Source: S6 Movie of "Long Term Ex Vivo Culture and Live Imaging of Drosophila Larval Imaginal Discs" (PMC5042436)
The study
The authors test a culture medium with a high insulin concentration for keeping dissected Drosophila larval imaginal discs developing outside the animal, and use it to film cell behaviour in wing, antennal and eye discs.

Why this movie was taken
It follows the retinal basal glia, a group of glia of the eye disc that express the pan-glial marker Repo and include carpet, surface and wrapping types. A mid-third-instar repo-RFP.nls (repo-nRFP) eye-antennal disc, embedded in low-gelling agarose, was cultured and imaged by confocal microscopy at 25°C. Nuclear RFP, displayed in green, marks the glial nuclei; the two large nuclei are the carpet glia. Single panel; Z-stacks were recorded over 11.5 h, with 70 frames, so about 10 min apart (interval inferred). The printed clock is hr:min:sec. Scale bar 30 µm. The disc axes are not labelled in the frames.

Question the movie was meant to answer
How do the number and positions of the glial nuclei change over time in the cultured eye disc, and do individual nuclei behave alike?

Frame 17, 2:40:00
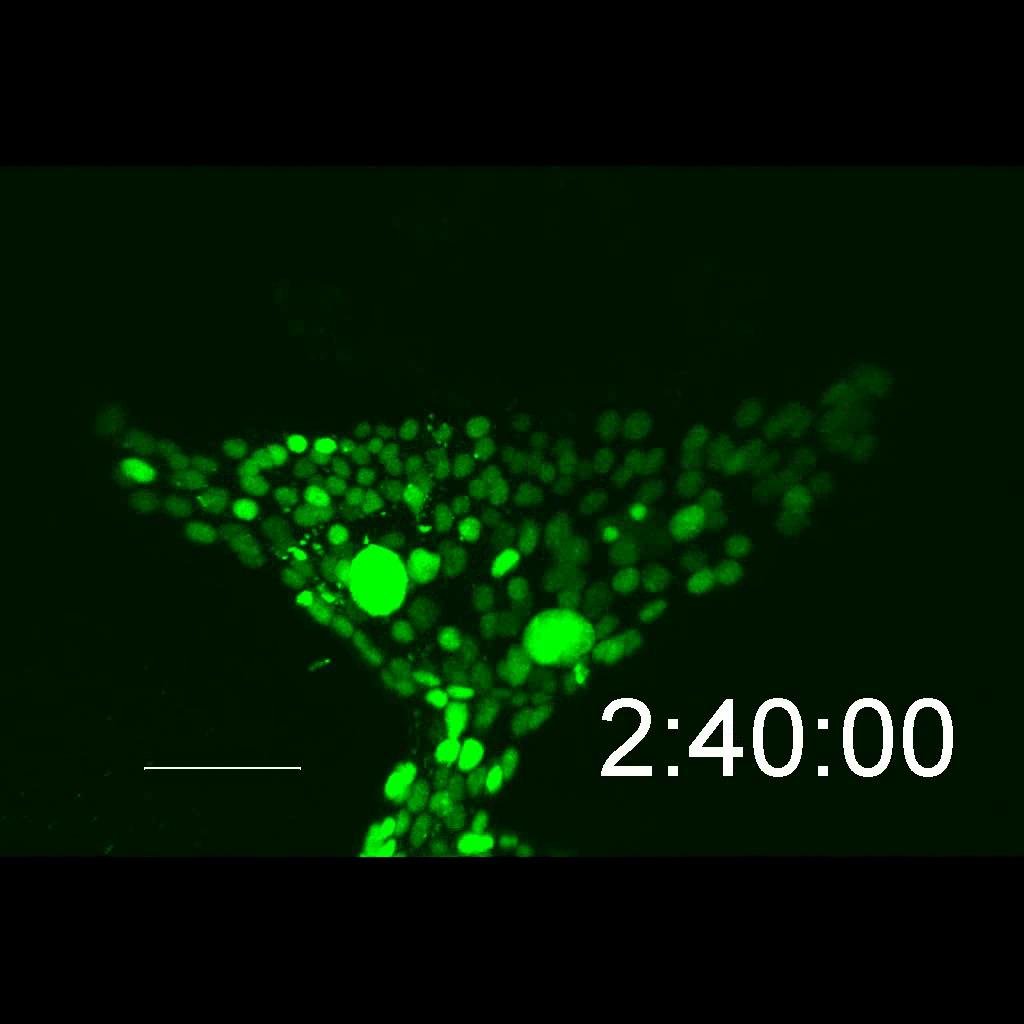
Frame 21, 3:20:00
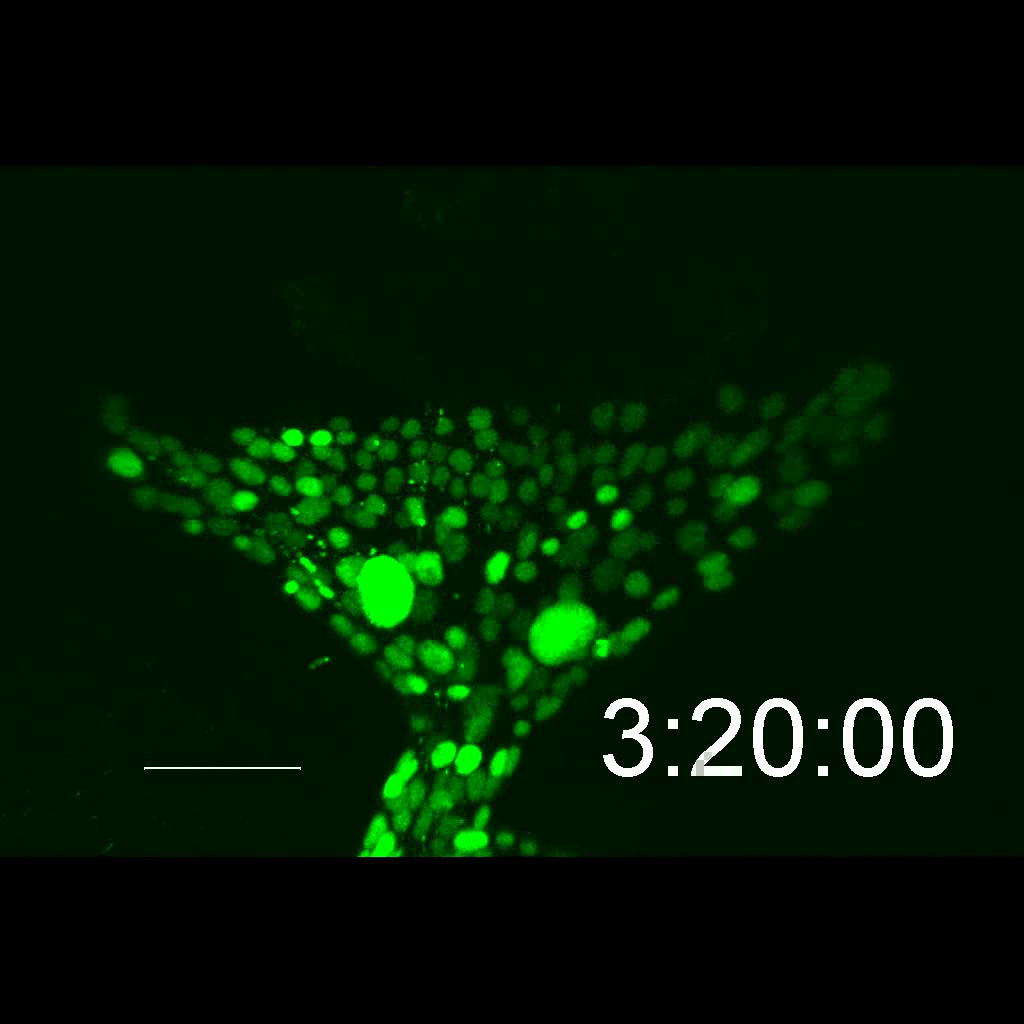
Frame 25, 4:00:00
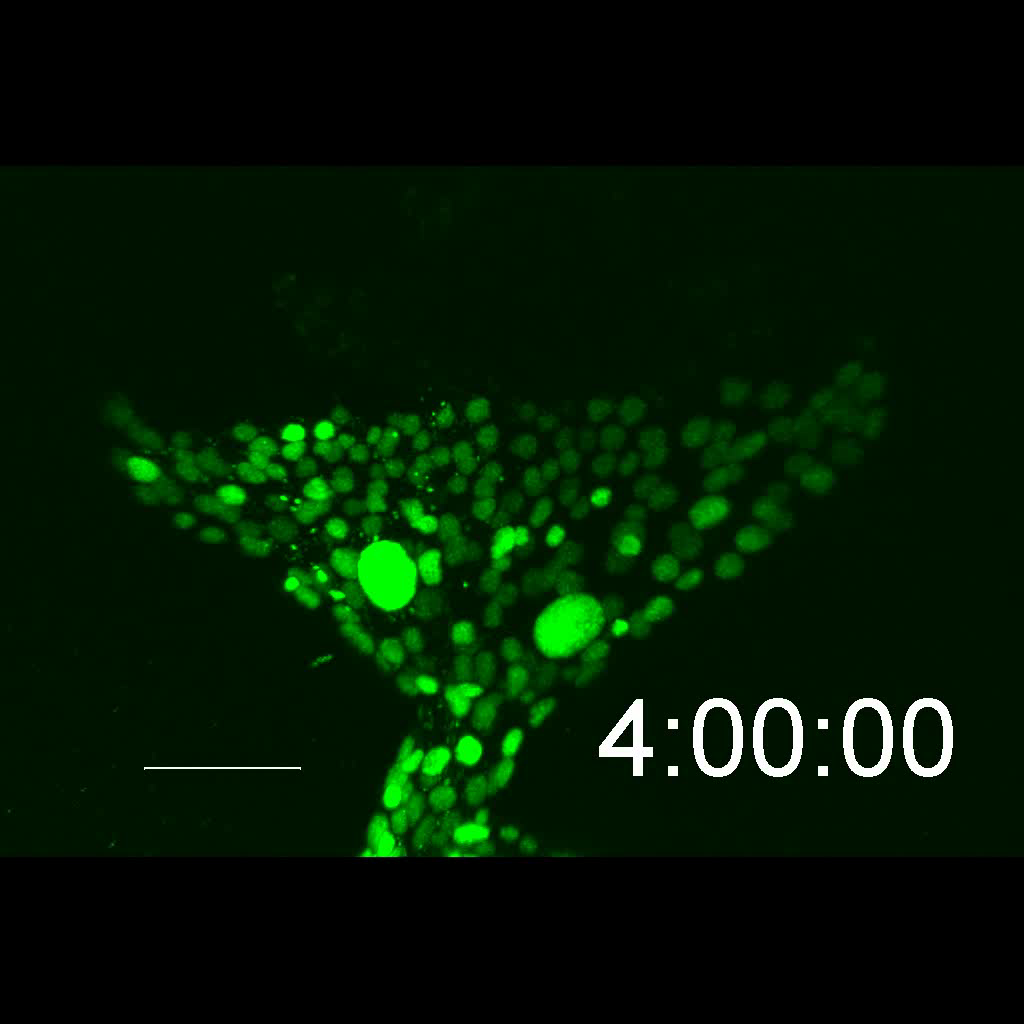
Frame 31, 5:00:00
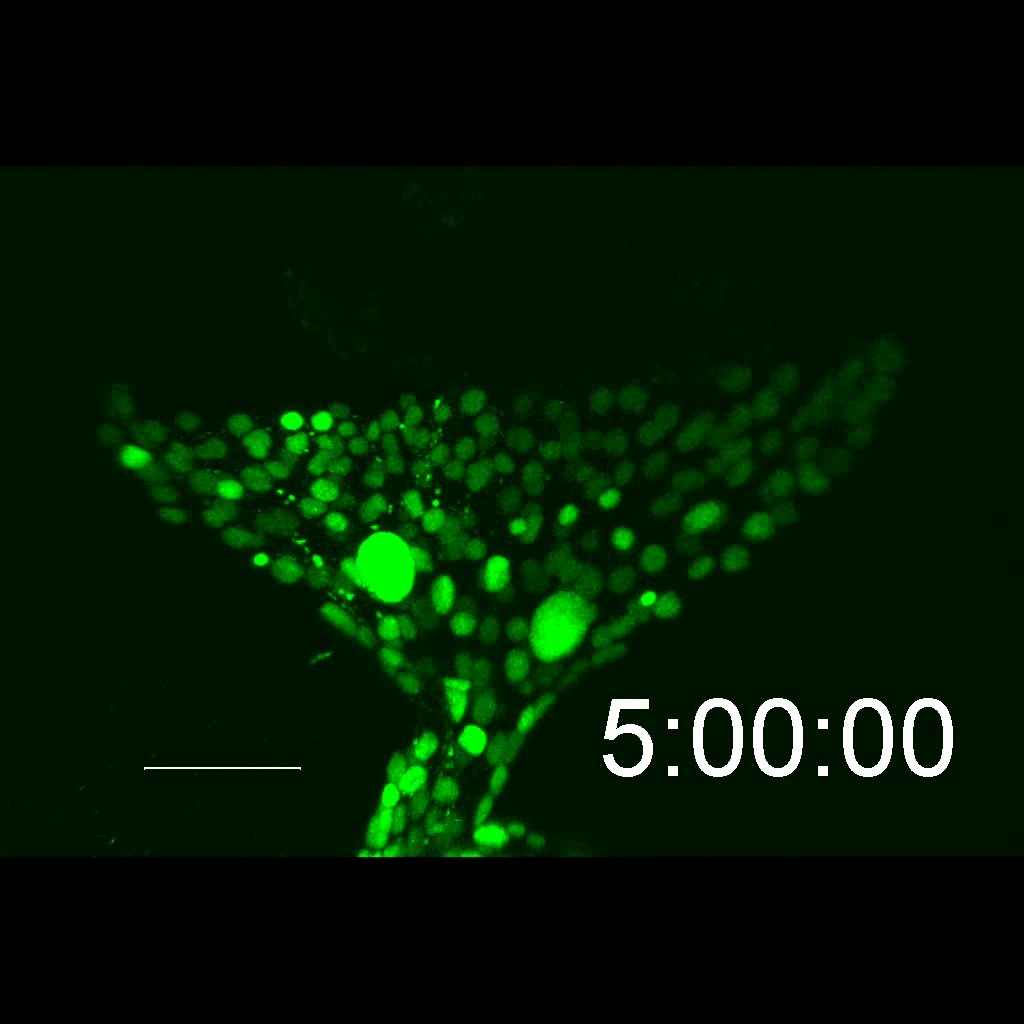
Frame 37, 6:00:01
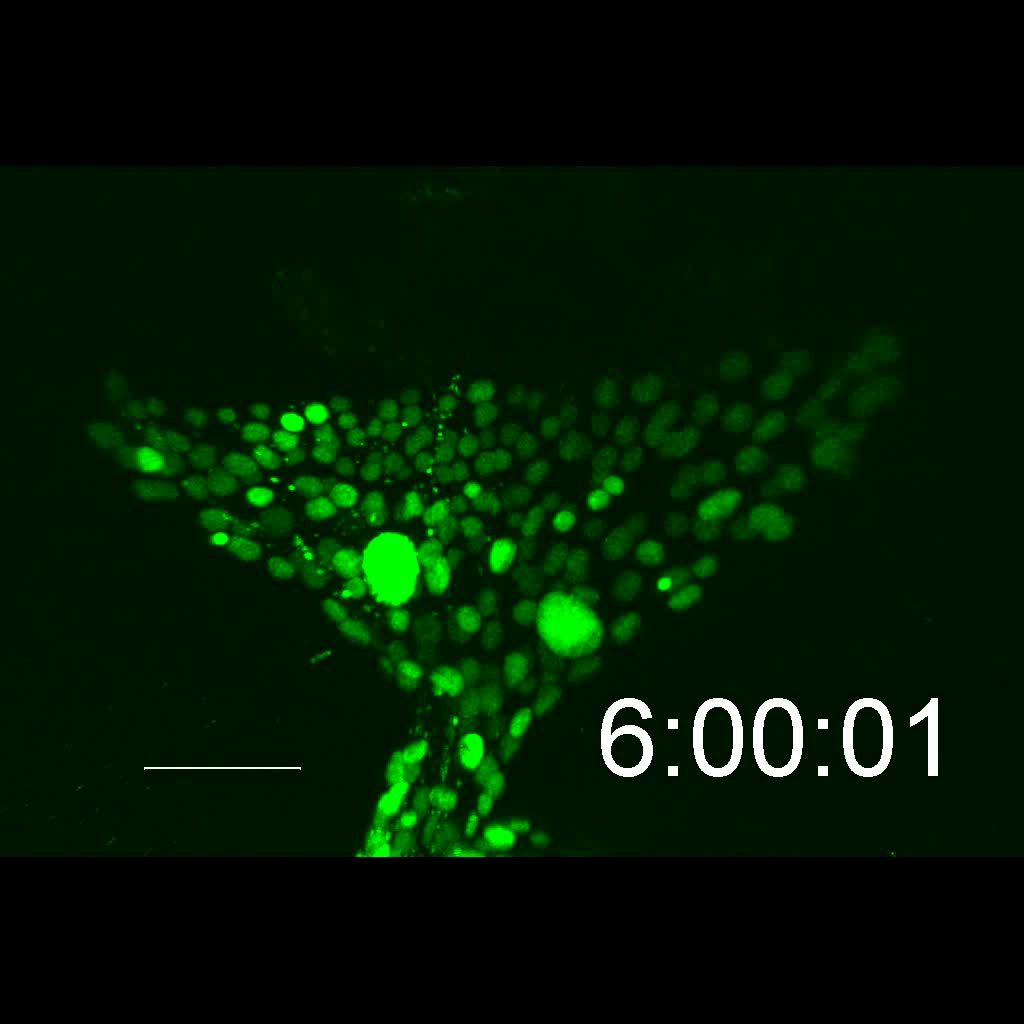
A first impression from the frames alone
Condensed bodies travel outward and forward along both margins, roughly as mirror images. The earlier notes follow one suspected corpse, on the flank nearer the clock. The opposite flank appears to have a counterpart. A small, round, very bright body beside the far carpet nucleus is clear from about 2:30. It moves toward that flank's tip by about 6:10, roughly 20 µm including tissue drift, and a similar compact body stays there to the end. The clock-side body also goes outward and forward, but it fragments by about 8:00. The fan widens by only about a tenth, so stretching alone is unlikely to carry either body that far. Inference: both may ride a common route, such as marginal surface glia, a carpet-cell sheet edge or an attached hemocyte. One corpse is degraded and the other, if it is a corpse, is not. A compact living migrating glial nucleus remains possible on the far side.

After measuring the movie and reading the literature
Two dead-cell-like remnants may ride migrating glia
In one cultured fly eye disc, two small, very bright nuclear remnants, one on each edge of the glial fan, travel about 25 µm outward beside or over a glial nucleus, and one of the two jolts backwards as its neighbour divides, as an attached passenger might.

The first reader saw two condensed bodies moving outward along opposite margins of the glial fan. Both are real, 2 of 2, in one disc. On the far flank a marginal nucleus brightens, becomes granular and by frame 17 is a small saturated body. On the near flank a similar body appears at frames 13-14. Each travels about 25 µm, against about 3 µm of image drift. The far body is followed to the end without dividing or decondensing. The near body shrinks from 142 to 23 pixels and fragments, with no matching loss of nuclear brightness.

What is untested comes first: there is no caspase, membrane or lysosome marker and only a projection, so death and engulfment are inferences.

Is it a common marginal route? Partly. Tracked marginal nuclei on both flanks also move outward, up to 7.9 µm on the left in frames 24-34 and 11-12.5 µm on the right in frames 17-30, so streaming contributes. But the bodies went about 12 and 20.6 µm in those spans, further than the tracked neighbours. A sister movie shows a carpet membrane edge along both margins, which remains a possible track.

Each body also has a companion. The far one stays 3.5-6.5 µm from one marginal nucleus at 13 of 13 hand-seeded keyframes. Automatic tracking failed after frame 31 and an overlap at frames 31-34 leaves some doubt. The near one lies over a dim nucleus from about frame 26 to 48, which separates intact as the remnant breaks up.

The most telling event happened once, in 1 of 2 bodies. At frames 49-50 the far companion turns to haze, then into two small nuclei, as in reference mitoses. In those frames the body recoils 5-8 µm while other regions move at most 2.3 µm, then returns forward. A passenger in or on that cell would do this. Against enclosure, the ring below the body did not brighten with the haze, and the far body is never surrounded by nuclear signal. By frame 61 it has left the rear daughter. Coincidence cannot be excluded from one event.

No clear repeat was found in 3 movies opened, none matched. The passages, Fig 5 and S2 Fig do not mention these bodies. Zebrafish skin cells dividing with engulfed apoptotic bodies are known, and corpse-laden fly macrophages stay motile. What may be new is the same behaviour in migrating retinal glia, for two bodies. A glial membrane marker with a caspase sensor would decide.

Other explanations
1. Extracellular corpse wedged between marginal glia and pushed by the outward stream, or stuck to one cell. For: neighbours on both flanks move the same way; no enclosure shown. Against: bodies outrun tracked neighbours; recoil with one cell's division. About 25%.
2. Compact living migrating nucleus (far body). For: persists 9 h, shrinks slowly, leads its neighbour. Against: arose by condensation with specks, about 2.3 µm across, always saturated, never decondenses. About 7%.
3. Unlabelled hemocyte carrier. For: invisible in RFP. Against: constant Repo+ companion, recoil with its mitosis. About 5%.
4. Drift or stretching alone. Against: about 3 µm drift versus 25 µm. Under 3%.
5. Carpet-cell sheet edge as conveyor. For: S10 shows bright carpet membrane along both margins. Against: no recoil predicted; other bright debris on the left flank at frames 1-30 stays near the carpet nucleus (seen in checks, not measured). Low, not excluded.
6. Coincidence of recoil and division. One event, so not excludable.

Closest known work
Nearest: PMC6400930 (opened): zebrafish epidermal stem cells engulf apoptotic bodies (mean 2.27 µm) and divide; time-lapse of a dividing cell containing them; 63.3% of dividing cells contain them. Same: non-professional phagocyte dividing with similar-sized dead-cell cargo. Differs: induced death, fish skin, uptake demonstrated. Left as possibly new: apparent carriage over about 25 µm by migrating fly retinal glia, 2 bodies, with a division in one case.
PMC7612538 (opened): Drosophila embryonic macrophages stay motile with corpses; professional phagocytes, no division found in the passages.
PMC7595039 (opened): retinal basal glia lineage; no glial death or engulfment found with the searched words.
PMC5360344 (opened): eye-disc glia overmigration; phagocytosis only as a possible role.
PMC8085119 (opened): mouse blastomeres clear apoptotic neighbours; nothing on dividing phagocytes found.
Abstracts only: PMC11581207, C. elegans polar body phagolysosomes; PMC10006210 and PMC4669801, fly embryonic glia engulf apoptotic neurons.

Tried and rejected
The blob tracker jumped to another nucleus at f49 and the threshold tracker lost the far body there because of the recoil; per-frame candidates replaced them. Automatic companion distances after f31 (7.9-16 µm left, 7.8-12 µm right) run against a companion if taken at face value; the images show the tracker switched to other nuclei, so hand-seeded keyframes were used on the left. Right companion distances near 0 at f34-48 are dominated by the body and are not used. The first haze measure stopped at the lost frames and was repeated. An earlier draft of this report said right-flank neighbours moved almost the body's own vector; the numbers show the same direction but about half the distance.

